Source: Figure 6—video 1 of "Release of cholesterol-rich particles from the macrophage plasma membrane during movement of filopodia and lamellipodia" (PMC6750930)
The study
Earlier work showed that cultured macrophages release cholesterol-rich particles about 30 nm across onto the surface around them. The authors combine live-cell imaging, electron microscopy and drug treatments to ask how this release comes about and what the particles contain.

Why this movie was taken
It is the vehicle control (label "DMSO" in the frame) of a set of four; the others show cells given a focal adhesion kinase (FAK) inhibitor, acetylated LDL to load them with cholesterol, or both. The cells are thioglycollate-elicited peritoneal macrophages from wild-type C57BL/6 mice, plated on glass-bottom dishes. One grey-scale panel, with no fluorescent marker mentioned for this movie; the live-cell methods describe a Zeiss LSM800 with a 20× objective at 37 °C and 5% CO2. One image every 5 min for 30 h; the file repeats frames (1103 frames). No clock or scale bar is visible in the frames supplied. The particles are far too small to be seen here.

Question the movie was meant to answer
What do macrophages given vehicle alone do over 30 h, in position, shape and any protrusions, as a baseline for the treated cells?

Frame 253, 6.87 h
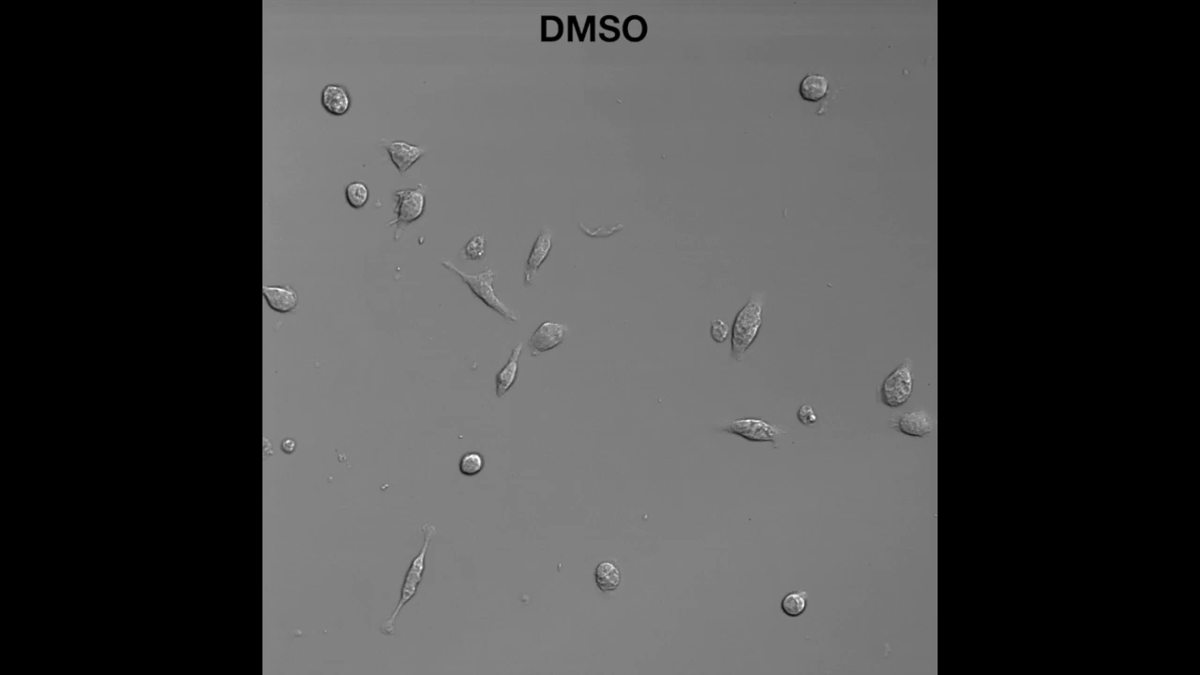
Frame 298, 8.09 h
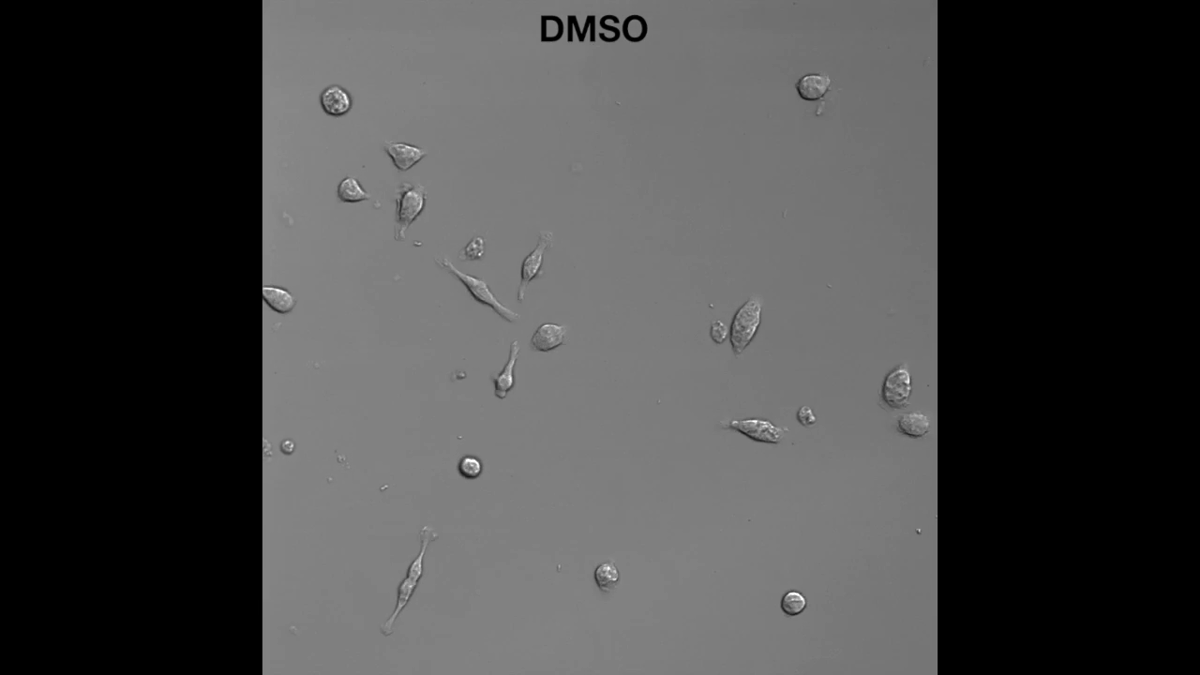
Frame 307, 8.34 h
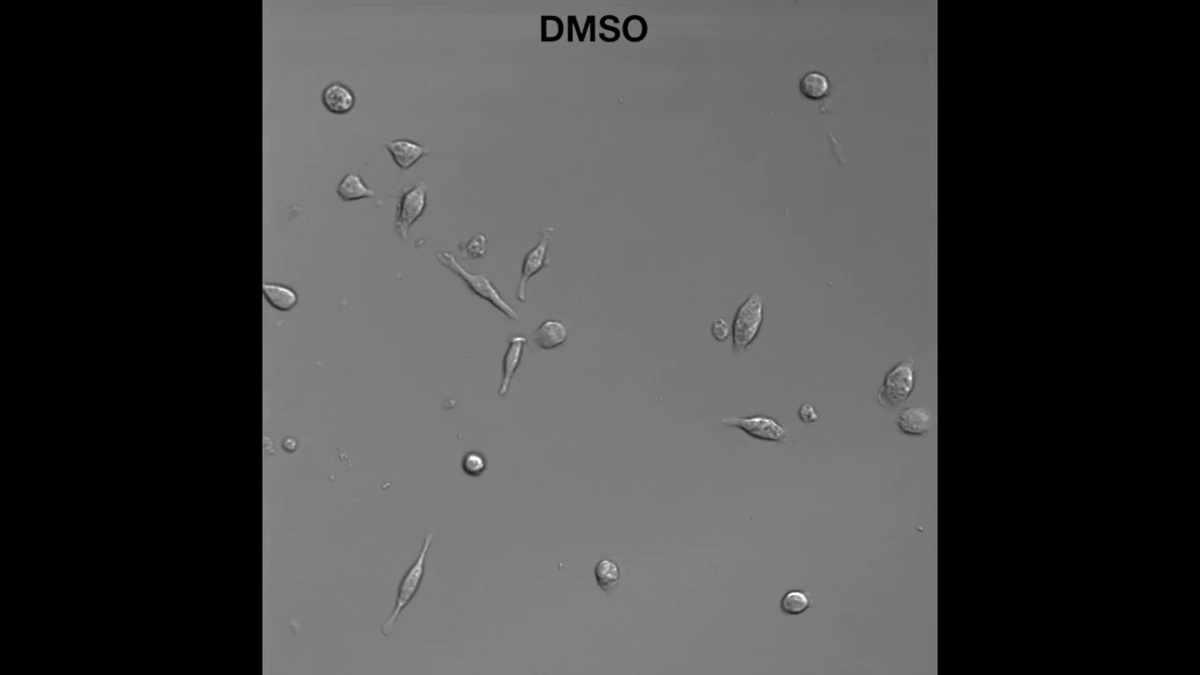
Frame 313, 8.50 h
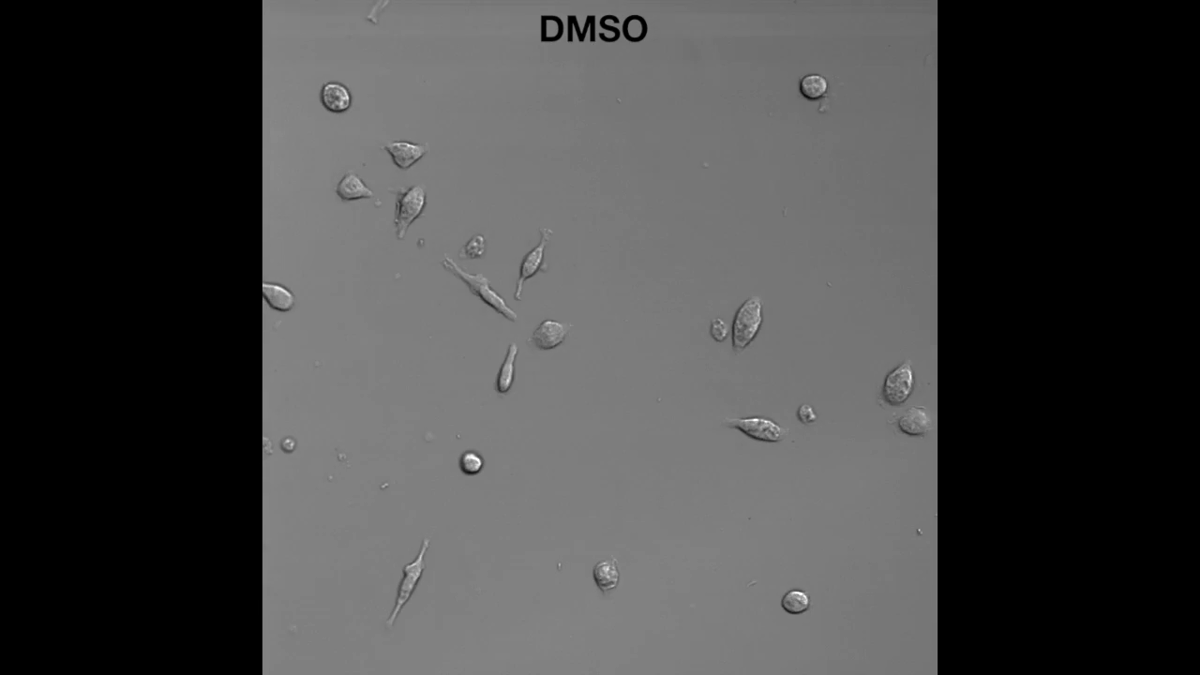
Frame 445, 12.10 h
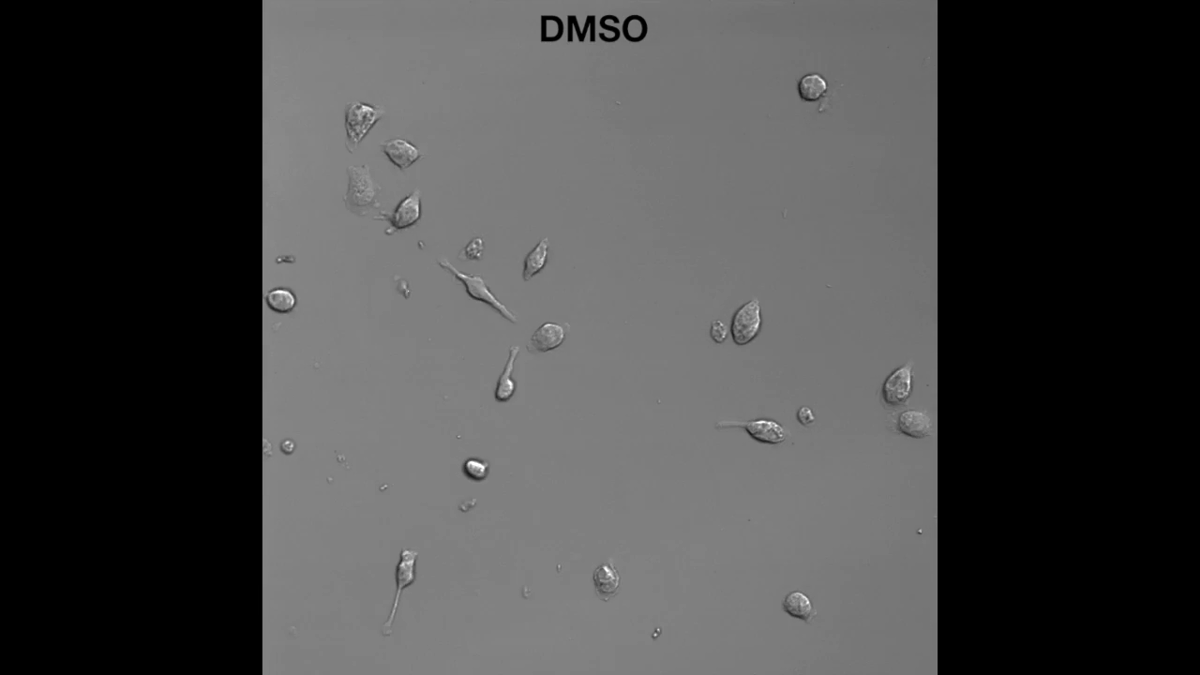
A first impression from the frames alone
Cell body shuttles between two held ends for many hours, then fades into one-sided parking before the other end detaches. Seen: the bulk alternates between upper and lower ends with almost no travel, crosses less often after about 14 h, stays mainly low from about 23.3 h, and the upper stalk is gone by 29.62 h. Inference: a cortical contractile oscillator may act between balanced adhesions, with gradual weakening on one side. Many crossings take only one or a few sampling intervals, so the real rhythm may be faster. The lower elongated cell does something similar, so it may be a distinct behavioural mode of vehicle-treated macrophages and a sensitive readout for FAK inhibition.

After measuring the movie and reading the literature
A macrophage's body flips between two anchored ends
For about ten hours one cultured macrophage kept throwing its body back and forth between its two ends without going anywhere, with no regular rhythm found at one image per five minutes; it then sat for hours at a time at one end or the other, and finally let go of one end within a single five-minute step.

A macrophage normally settles which end is front and which is back, then moves. One cell of 13 tracks in this control field does not. It stays on one axis, stretched between two attached ends, and passes its thick body from one end to the other.

The behaviour is real. All 370 distinct images show the rounded body at the upper tip with a thin stalk below, then at the lower tip with the stalk above, repeatedly. The body wanders about twice as much as the tips (SD 9.8 px against 5.3 and 3.6), though the tips also shift with each swing. The cell starts flat and balls up as it goes. Swaps run at about two to three per hour between 5 and 14 h, then only three occur in the remaining 16 h. It parks up for over four hours, goes down, goes up again, and from 23.3 h stays down. At 29.5 h the upper stalk, stationary for six hours, is lost within one interval. The decline holds at 12 of 12 analysis settings.

Is it an oscillator? Not a regular one. No window has a spectral peak beyond chance, and early waiting times spread as widely as their mean, as random switching would give. The test would have found a steady 20-60 min rhythm almost always, but a strongly irregular one only a fifth of the time. Many crossings take one or two intervals, so a faster rhythm remains possible. Against a two-state switch, body position in the fast phase forms one broad peak; two peaks appear only after 14 h. I infer an irregular switch between polarity states that becomes harder to flip, at about 55%.

A failing cell is a serious rival. Eight of ten cells tracked throughout slow down, and the lower elongated cell, which changes ends more rarely, breaks up at about 21 h. Gradual weakening of one attachment is not supported by tip position. Nor is this shown to be a mode of vehicle cells: rates look lower with the FAK inhibitor (p = 0.087) but not when cholesterol loading is added. One cell there changes sides repeatedly while bending and drifting.

The paper uses these movies only to say that cells remain mobile; the paired supplement shows particle lawns. The nearest published behaviour is melanoma cells on post arrays whose two ends alternate; cells also hop between printed islands. What is left is a modest single case on plain glass, slowing over a day. Imaging every few seconds with myosin and adhesion markers, in many cells, would decide.

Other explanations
1. Cortical contractile oscillator (first reader). For: repeated crossings at 5-14 h; one broad peak of position. Against: no spectral peak, CV near 1. Regular 20-60 min rhythm not supported; one below about 10 min or strongly jittered is untestable here. About 20%.
2. Failing cell: stress, light exposure or poor adhesion makes it round up and roll between two tethers before detaching. For: progressive rounding, slowing of 8 of 10 cells, end release, and break-up of the lower elongated cell at about 21 h. Against: this cell stays intact for 30 h and its tips remain active through about 20 h. It can coexist with the best explanation as the cause of the slowing. No viability marker. About 20% as sole cause.
3. Complete detachment and re-attachment of each end between images. For: crossings take one or two intervals and tips shift with the body. Against: a thin stalk stays visible through most swings. Momentary release under 5 min cannot be excluded. About 4%.
4. Artefact (drift, focus, repeated frames, neighbour merging). Against: distinct frames used, drift removed, neighbour pixels masked in the single-cell measurement, neighbour does not swing in the same crops. About 1%.
Gradual weakening of one side: not supported. The upper tip was stationary for six hours, then lost in one interval; weakening without visible movement is untested.

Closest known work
Nearest: PMC5436877 (opened by keyword): model of melanoma cells on fibronectin post arrays; cells are persistent, random or oscillatory, with lamellipodia at opposite ends out of phase, explained by Rac/Rho competition with adhesion feedback. Same: two-pole alternation along one axis. What is left as new: a macrophage on glass without topography, with no rhythm found and a swap rate that falls until one end lets go, seen in one cell.
PMC12392504 (opened by keyword): limit-cycle hopping versus bistability with noise-driven hops on two-state micropatterns. Differs: whole-cell travel between imposed islands.
PMC10014943 (opened by keyword): CHO cells with active and inactive modes and a Rac/Rho/paxillin mixed-mode oscillation model. Differs: no body transfer between two held ends in the passages read.
PMC4848558 (opened by keyword): fluttering monocytes and Rho-dependent tail retraction. Differs: chemotaxis, no two-end shuttling in the passages read.
PMC4342038, PMC5802837, PMC9090490 (search results only, not opened): macrophage motility and elongation; macrophage podosome oscillation and actomyosin; T-cell shape oscillation.

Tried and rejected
- Periodicity: three windows against a noise model with memory, no peak; sensitivity tested with injected rhythms.
- Distinct mode of vehicle cells and FAK readout: not shown. Median side-swap rate per track is 0.21/h DMSO (13), 0.07/h FAK inhibitor (8), 0.19/h AcLDL (17), 0.36/h AcLDL+FAK inhibitor (20). DMSO against FAK inhibitor p = 0.087, the others p about 0.6. One field each. One DMSO track (0.84/h, near (268,346), first 8 h) probably joins this cell to its neighbour, which inflates the DMSO side. The combined treatment shows no fall.
- Top hit in AcLDL+FAK inhibitor (2.36 swaps/h) rejected on viewing: a spread cell whose lamellipodia vary round a central body. Another hit (15 swaps) is a cell with a rotating flap.
- The first tracking run returned no output and was replaced.

